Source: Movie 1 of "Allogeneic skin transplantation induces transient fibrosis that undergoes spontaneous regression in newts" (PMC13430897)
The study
The authors graft skin in adult Japanese fire-bellied newts (Cynops pyrrhogaster, wild-type) and compare grafts from the same animal (autologous) with grafts from another, presumably unrelated, individual (allogeneic). A 3 × 3 mm piece of red ventral skin is rotated by 90° and sutured into a full-thickness defect of the same size on the dark back.

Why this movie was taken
It accompanies still images of grafts at 2 and 6 weeks after transplantation, taken to check blood flow in the graft. It opens with a title card about blood flow in the two graft types. Grafts are seen from the surface in natural colour, with no label mentioned: red-orange is grafted ventral skin, dark is surrounding dorsal skin. In the closing layout two grafts are side by side, with what appear to be magnified views below. Autologous left and allogeneic right is likely but not confirmed; which week each part shows must be read from any labels. Frame interval, playback speed and scale are not stated.

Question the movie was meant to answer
Is moving blood visible inside each type of graft, and does this differ between graft types or time points?

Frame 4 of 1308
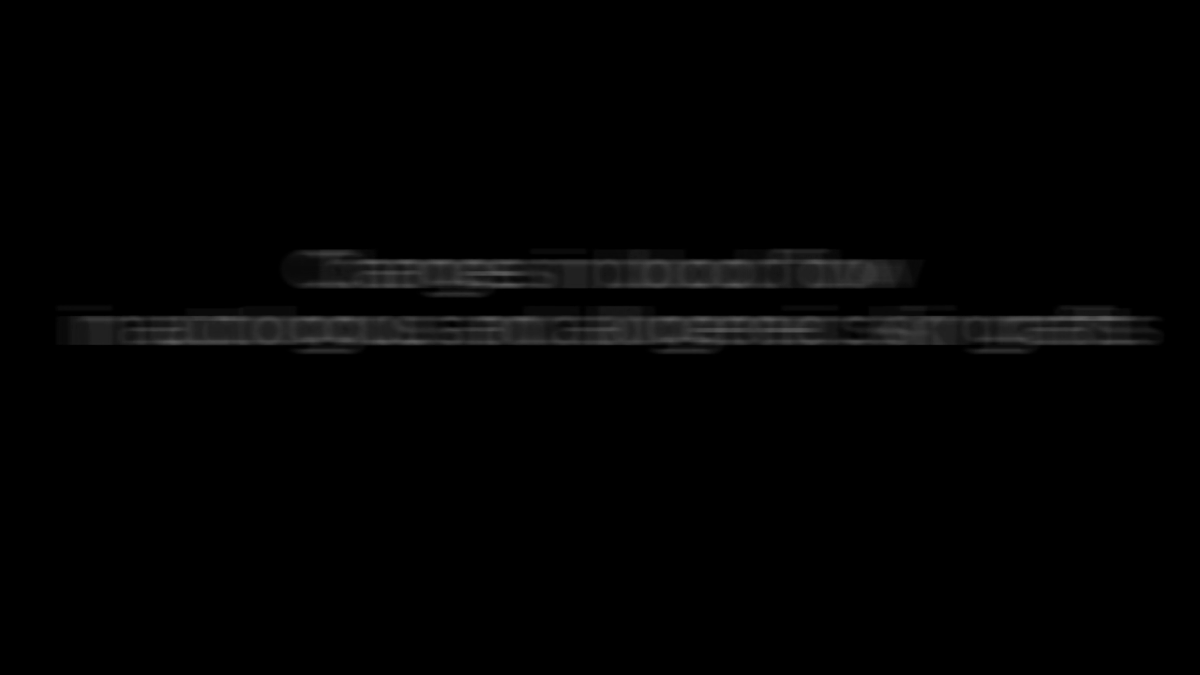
The system is a piece of newt skin that must regain a blood supply after being cut from the belly and stitched into the back. Amphibian skin has a thin epidermis over a dermis holding glands, pigment cells and a dense capillary network, which also serves gas exchange. Excision severs those vessels, so the graft at first lives on diffusion from the wound bed. In other skin grafts, host vessels then join the graft's old vessels or grow in as new ones, and flow resumes. The ventral pigment cells mark donor tissue against the dark host back, and large, nucleated, haemoglobin-filled red cells should make flow visible without a label.

An autologous graft should be tolerated. An allogeneic one carries foreign antigens, including MHC molecules, that host T cells can attack. In other work, salamanders and newts typically reject such grafts slowly, over weeks, and sluggish or stopped capillary flow, followed by pigment-cell loss, is a classic sign. Sampling at 2 and 6 weeks could therefore separate failure to connect from later loss of a working circulation.

No tissue is visible yet: only the title, on changes in blood flow in autologous and allogeneic skin grafts, is appearing, so the state of either graft's circulation remains unknown.

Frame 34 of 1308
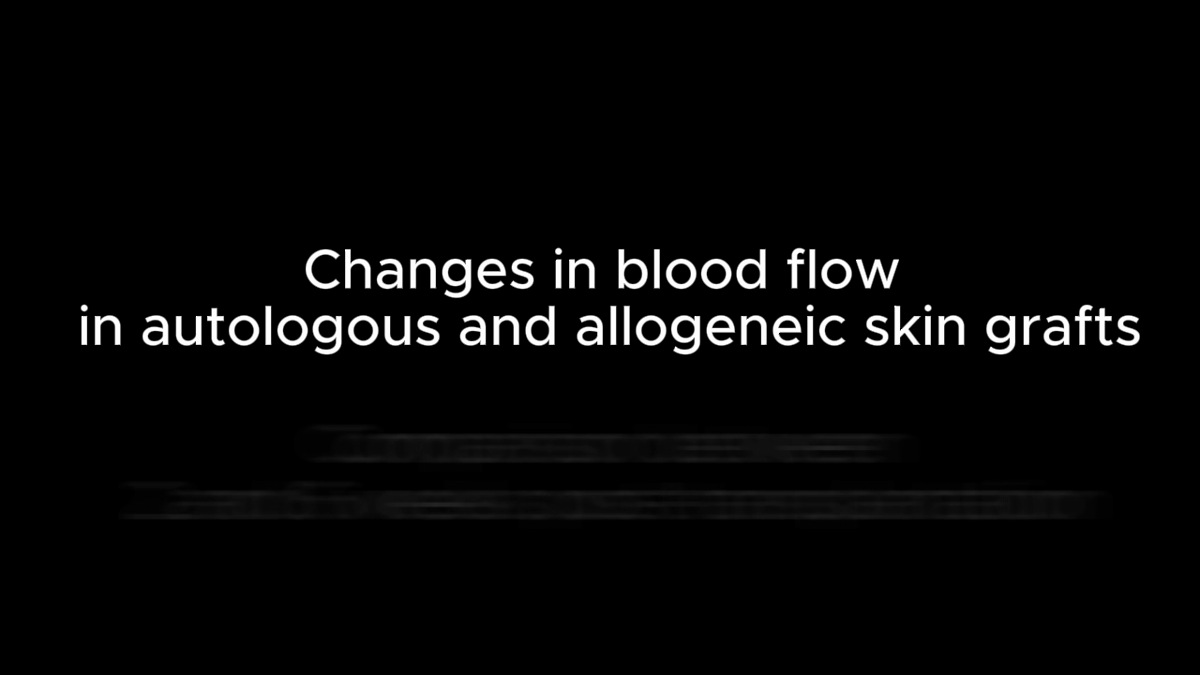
Neither graft is on view yet, so nothing can be said about its circulation. The title is now fully legible, and a second line is only starting to appear, apparently announcing a comparison between 2 and 6 weeks after transplantation, though it is still too blurred to read with certainty.

If that reading holds, the movie compares separate recordings made weeks apart, not one continuous record of a graft gaining or losing its vessels. Within each recording, only the passage of red cells through vessels that already exist can be followed. Any growth, regression or immune damage between the two ages will have to be inferred from the difference between them. Red colour alone will not be evidence of perfusion, because the ventral skin's own pigment is red-orange and stagnant blood is also red; only cells moving along a vessel would show it.

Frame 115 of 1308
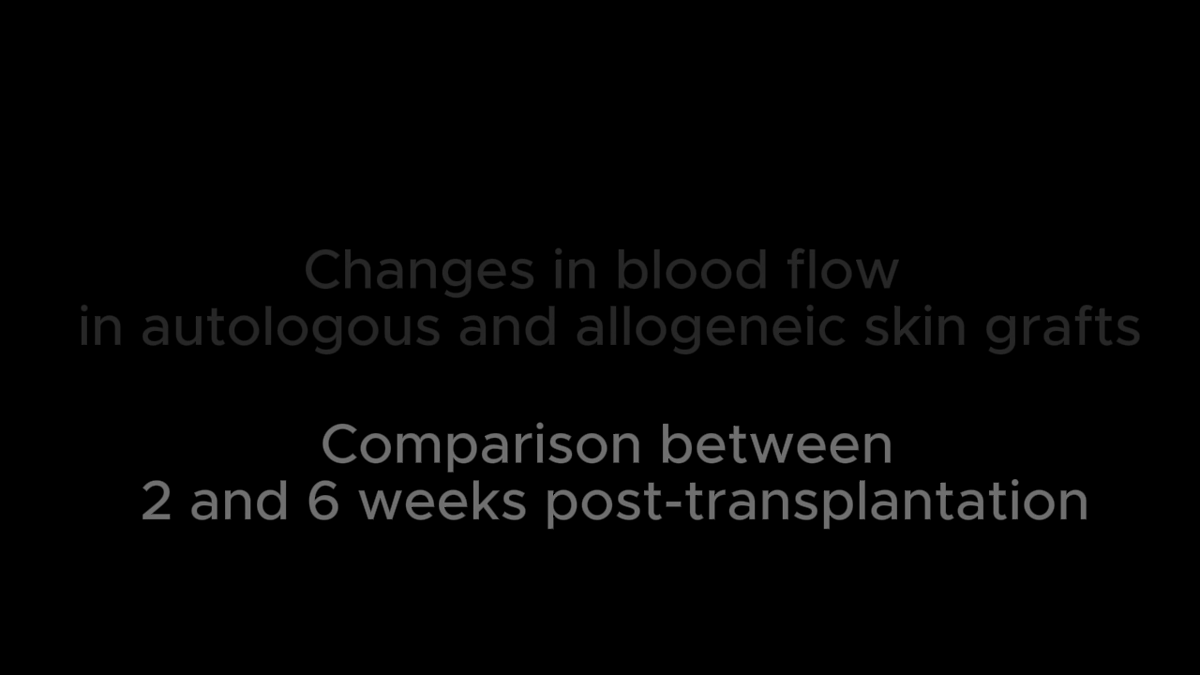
No graft has come into view, so its circulation is still unobserved. The second title line is now legible before fading and confirms a comparison between 2 and 6 weeks post-transplantation, which settles the earlier tentative reading.

The two ages ask different things of the tissue. At 2 weeks, moving red cells would show that host vessels had already connected with the graft, something both graft types could probably achieve, since vessel joining and ingrowth are wound-healing responses that need no tissue match. At 6 weeks, flow would show that the circulation had been maintained. If an allogeneic graft flowed early but not late, immune injury to the donor endothelium, with clotting or blocked capillaries, would be a likely cause; absent flow at both ages would fit failed connection equally well. The autologous graft is the control for surgical damage and for normal remodelling of vessels over those four weeks.

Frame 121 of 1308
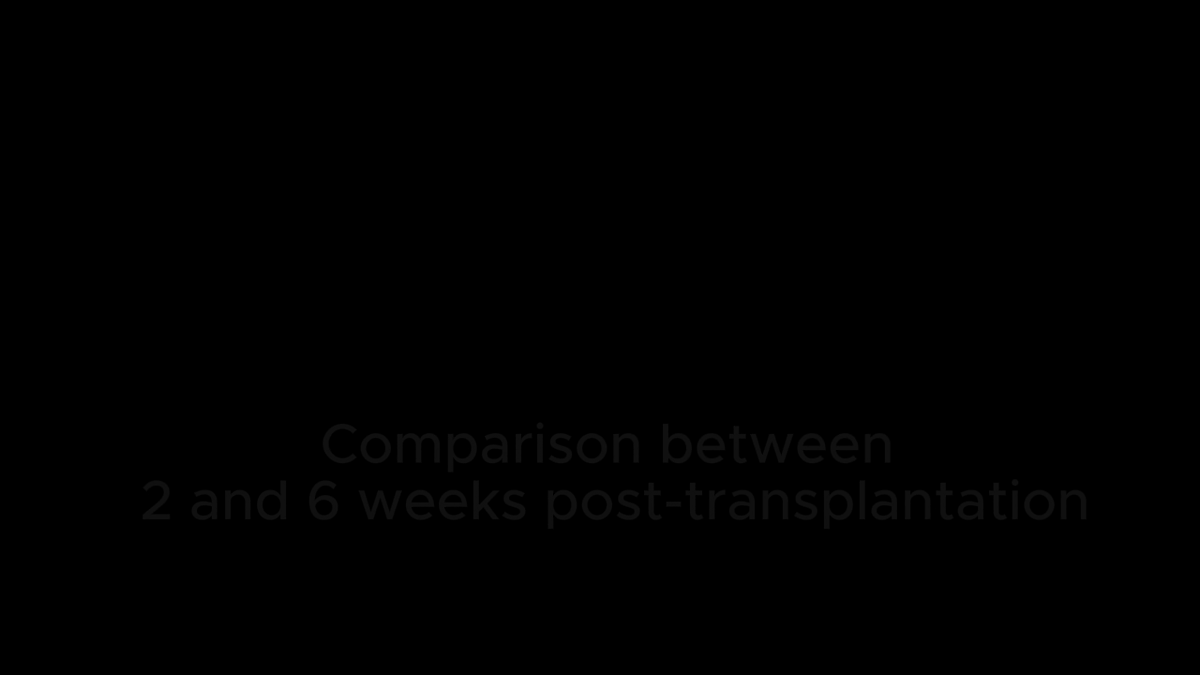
Neither graft has been shown yet: the title card is simply fading out, and even with the dim frame brightened there is no skin behind the words. The interval therefore adds nothing about circulation in either graft, and the expectations set out for 2 and 6 weeks remain untested.

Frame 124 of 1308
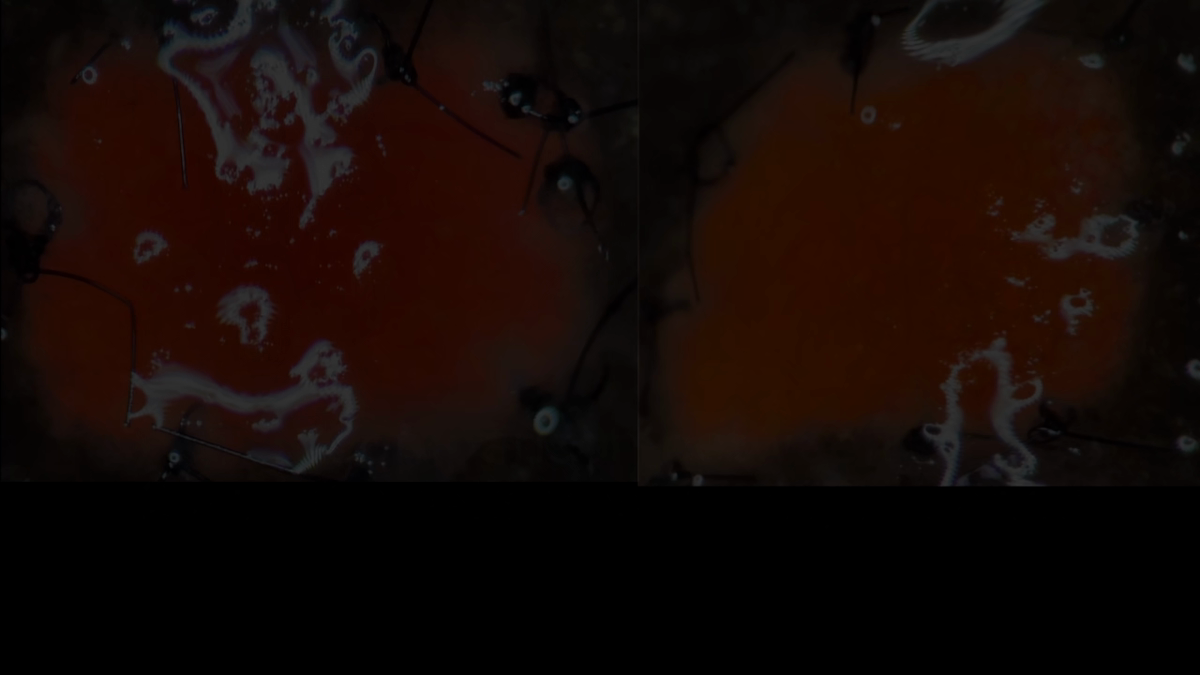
Both pieces of belly skin have survived as tissue in the host's back so far: as the first grafts fade in side by side, each still carries a broad field of red-orange ventral pigment cells, with no obvious open gap or blackened dead area, though the image is still dim. Sutures remain around both margins, which probably means these are the 2-week grafts, but no label yet confirms the age or which graft is allogeneic. The pigmented fields end in a blurred rim against the dark host skin, perhaps where healing epidermis and dermis bridge the cut.

One graft looks deeper red and the other more orange. More blood in the dermis could do this, but so could donor differences in pigment or uneven lighting, so it cannot be read as better perfusion or early rejection. Retained pigment argues against advanced rejection in either graft. No vessels or moving red cells can be made out yet.

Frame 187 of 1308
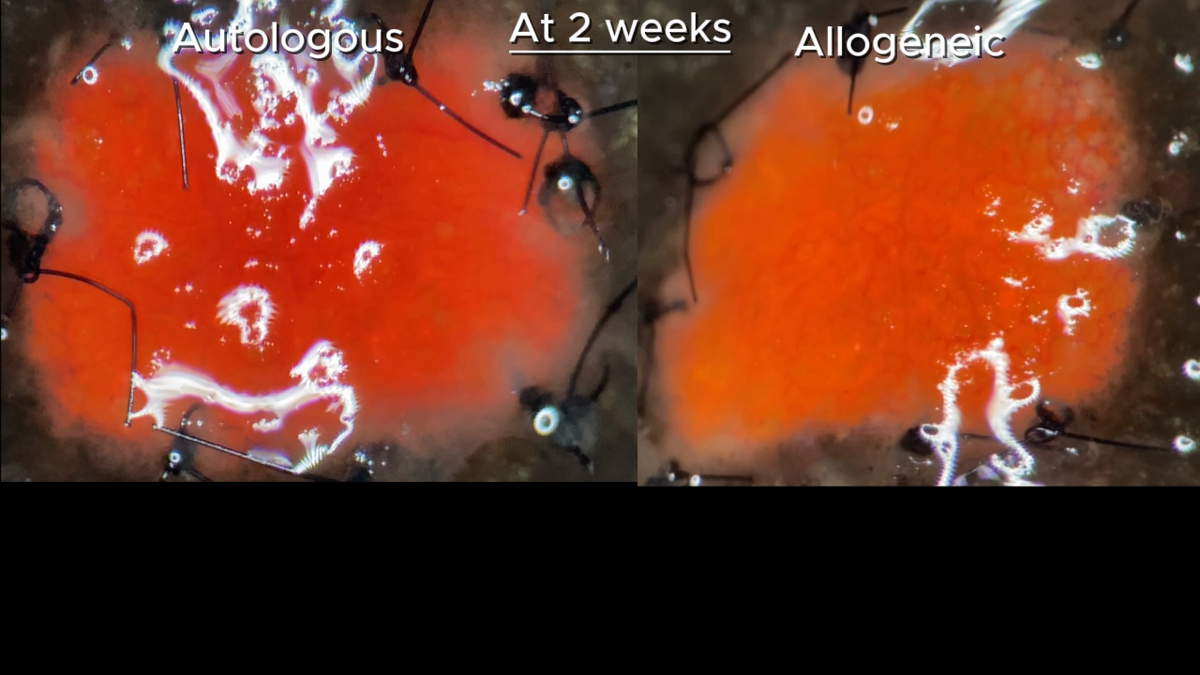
At 2 weeks both grafts are living, pigmented skin with blood moving through them. The labels now confirm the age, with the autologous graft on the left and the allogeneic one on the right. Played continuously, small dark and light packets, probably red cells and the gaps between them, slide one way along thin branching paths in both grafts, each vessel keeping its own direction. Flow with a fixed direction means that host blood enters and leaves, so both grafts have connected to the host.

Both keep dense ventral pigment, and a pale, pigment-poor band joins much of each margin to the dark host skin, probably new epidermis and dermis that pigment cells have not yet filled. In the allogeneic graft, fine dark branching lines run through the pigmented dermis, and one corner, where the pigment is thinner, shows a reddish mesh of blood-filled vessels. That corner could reflect early pigment-cell loss, host tissue growing in, or the donor's belly pattern. Vessels are harder to make out by eye in the deeper-red autologous graft, yet the moving blood shows that they are there.

Pigment and margins do not change visibly over this interval.

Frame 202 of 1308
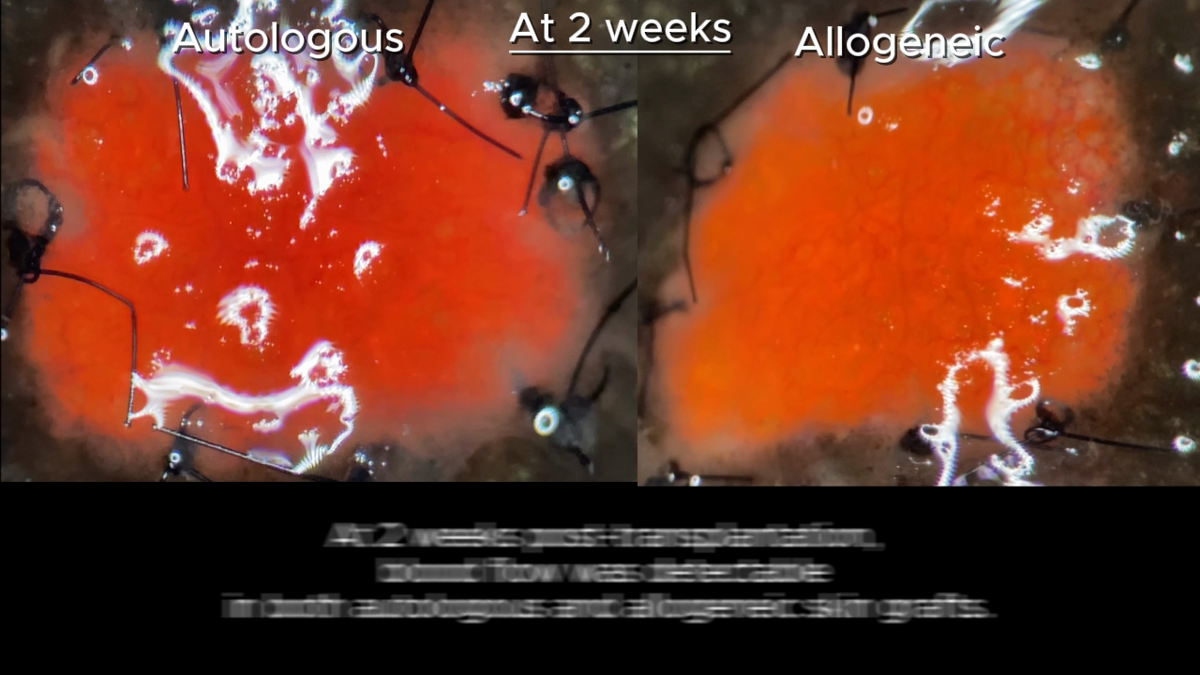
Blood keeps moving in both grafts over this short interval, in the same directions along the same vessels as before, while the pigmented fields, pale margins and the allogeneic graft's vessel lines hold still. The authors' caption, still blurred, apparently states that blood flow was detectable in both graft types at 2 weeks, which agrees with what the recording shows.

Both grafts have therefore passed the connection step. Sustained flow needs a complete circuit, with host blood entering the graft's dermis and draining out again, so a later loss of flow in the allogeneic graft would point away from failed connection and toward damage or blockage of working vessels. Perfusion would also carry a cost for that graft: the blood that brings oxygen could bring host lymphocytes to any surviving donor endothelium, probably an early place for them to meet foreign MHC.

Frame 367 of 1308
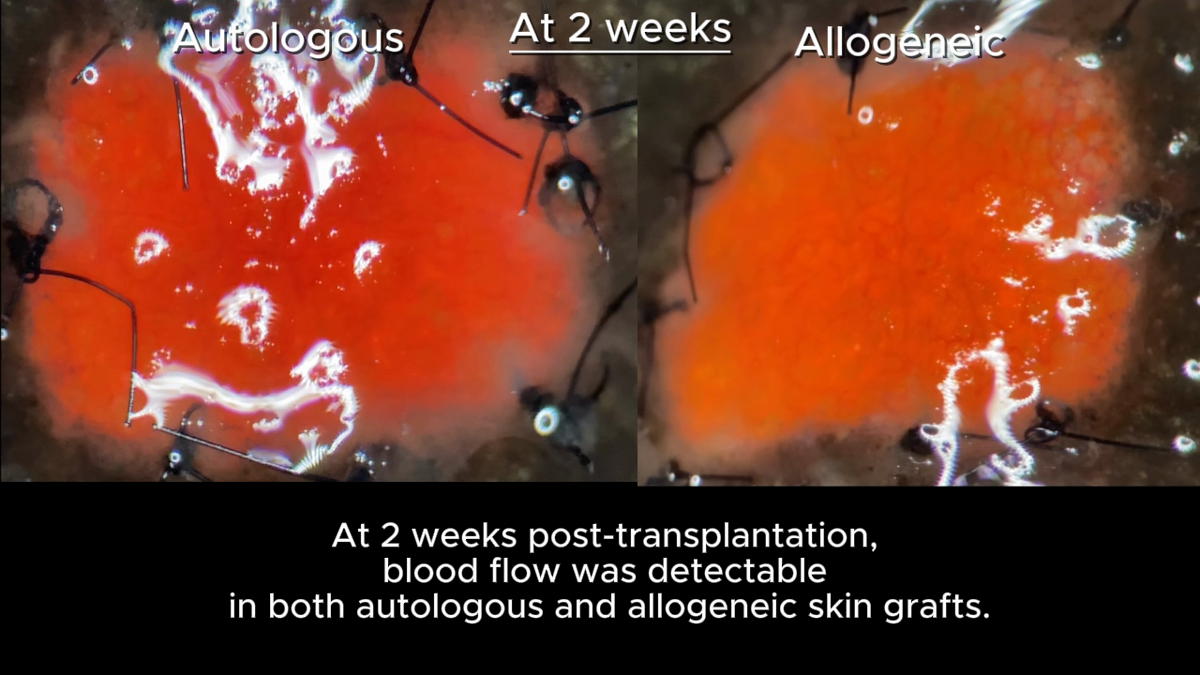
Blood flows through both grafts during this interval. In the autologous graft it can be followed at scattered sites across the field, and in the allogeneic graft from the densely pigmented interior to the reddish mesh of the thin corner. Single cells are not resolved; the evidence is contrast that advances along a vessel, by roughly 1-2% of the graft's width every three frames. The caption, now fully legible, reports flow in both types at 2 weeks, and the recording bears it out.

Partway through, near frame 304, both grafts jump at once and the same short recording begins again, so the unchanged pigment and vessels afterwards are a replay and not evidence of longer stability.

In the thinly pigmented corner, the reddish mesh encloses rounded pale units, probably skin glands between dermal capillaries; in normal skin of this newt a horizontal capillary network lies at about the level of the pigment cells and between the glands (PMC8698868). If so, the graft's dermis still has its organised architecture, with no spreading dark patches to suggest haemorrhage or widespread stasis. Together with the flow, that argues against advanced vascular rejection at this age, although T cells could already be infiltrating unseen.

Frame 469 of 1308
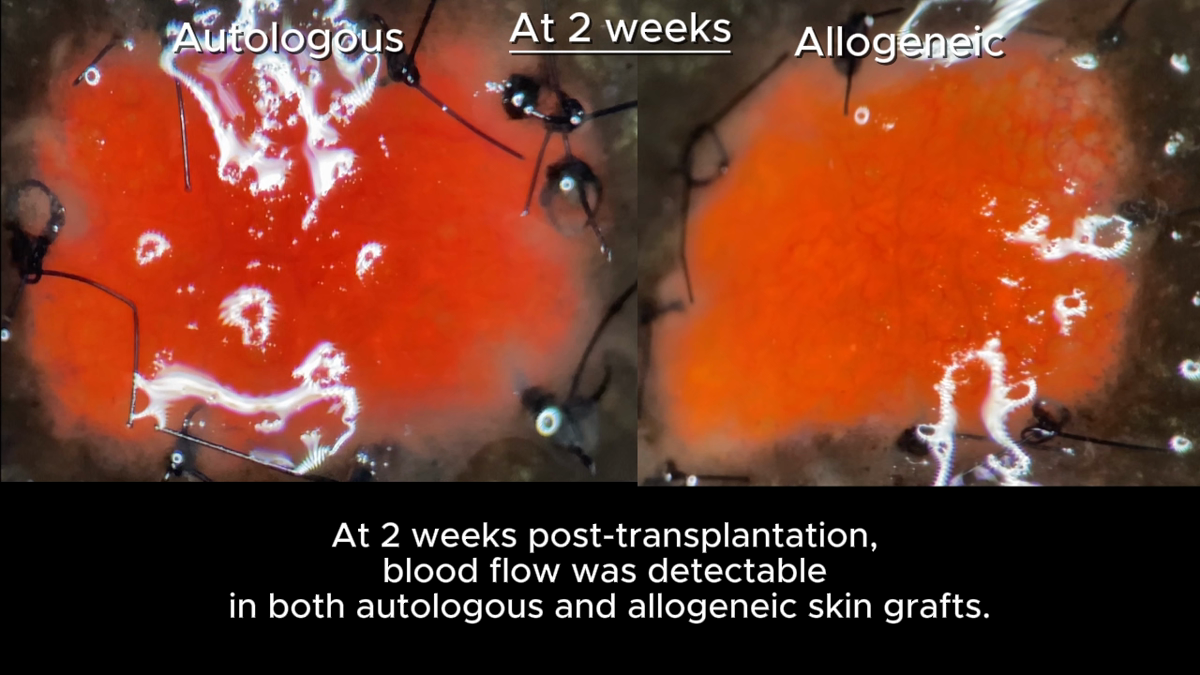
The allogeneic graft holds a perfused dermal network at 2 weeks. Fine dark lines branch and rejoin across much of the pigmented field, not only in the thin corner where the reddish mesh wraps the pale units, and blood continues to run along them in fixed directions. That layout fits a capillary plexus at the level of the pigment cells, and nothing in it looks swollen or broken.

The autologous graft also shows a few faint dark lines near its centre, and moving blood reveals more vessels under its denser pigment than the still picture does. Its weaker lines therefore reflect concealment and not poorer perfusion. Neither graft's margin or pigment changes, as expected because this is a replay of the same recording. Working flow cannot exclude early lymphocyte attack on the endothelium.

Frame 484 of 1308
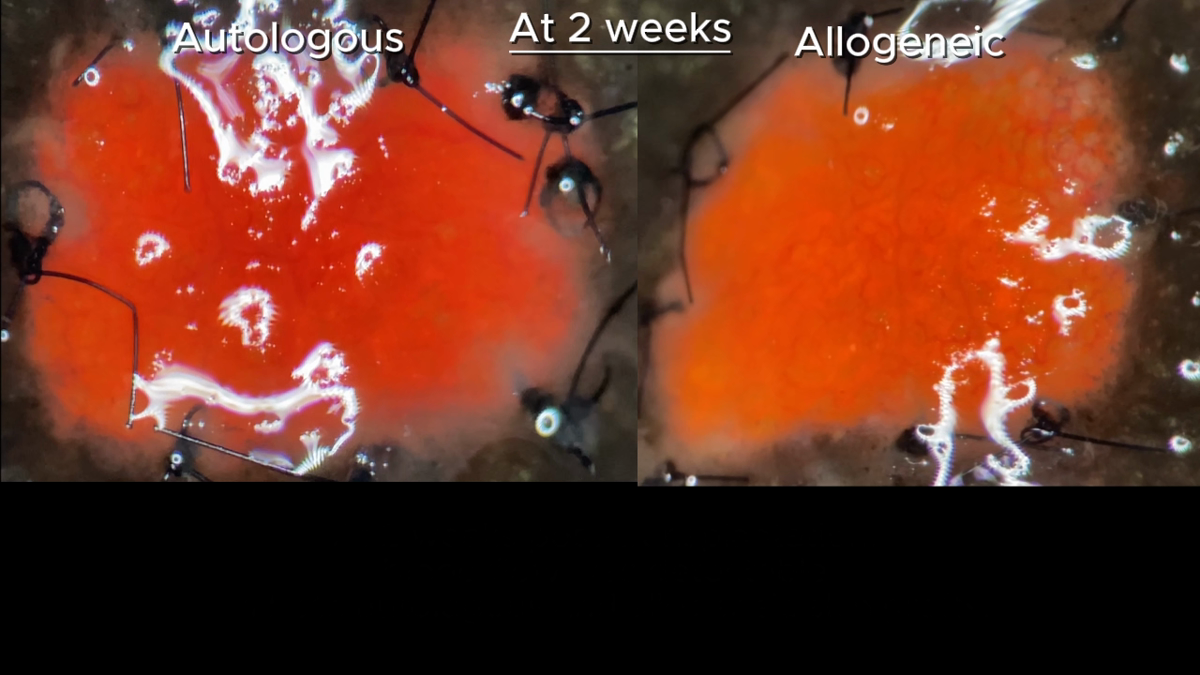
Both grafts remain perfused over this short interval, with blood still advancing along the same vessels while the authors' caption fades out. The allogeneic graft's branching network, the reddish mesh around the pale units in the thin corner, and both healing margins stay in place.

The movement shows as packets of contrast, not as separate cells. Newt red cells are very large, so they probably pass through dermal capillaries in single file or short trains, with pigment blurring their outlines. A closer view should show better how the flow is organised, above all where the pigment is thin.

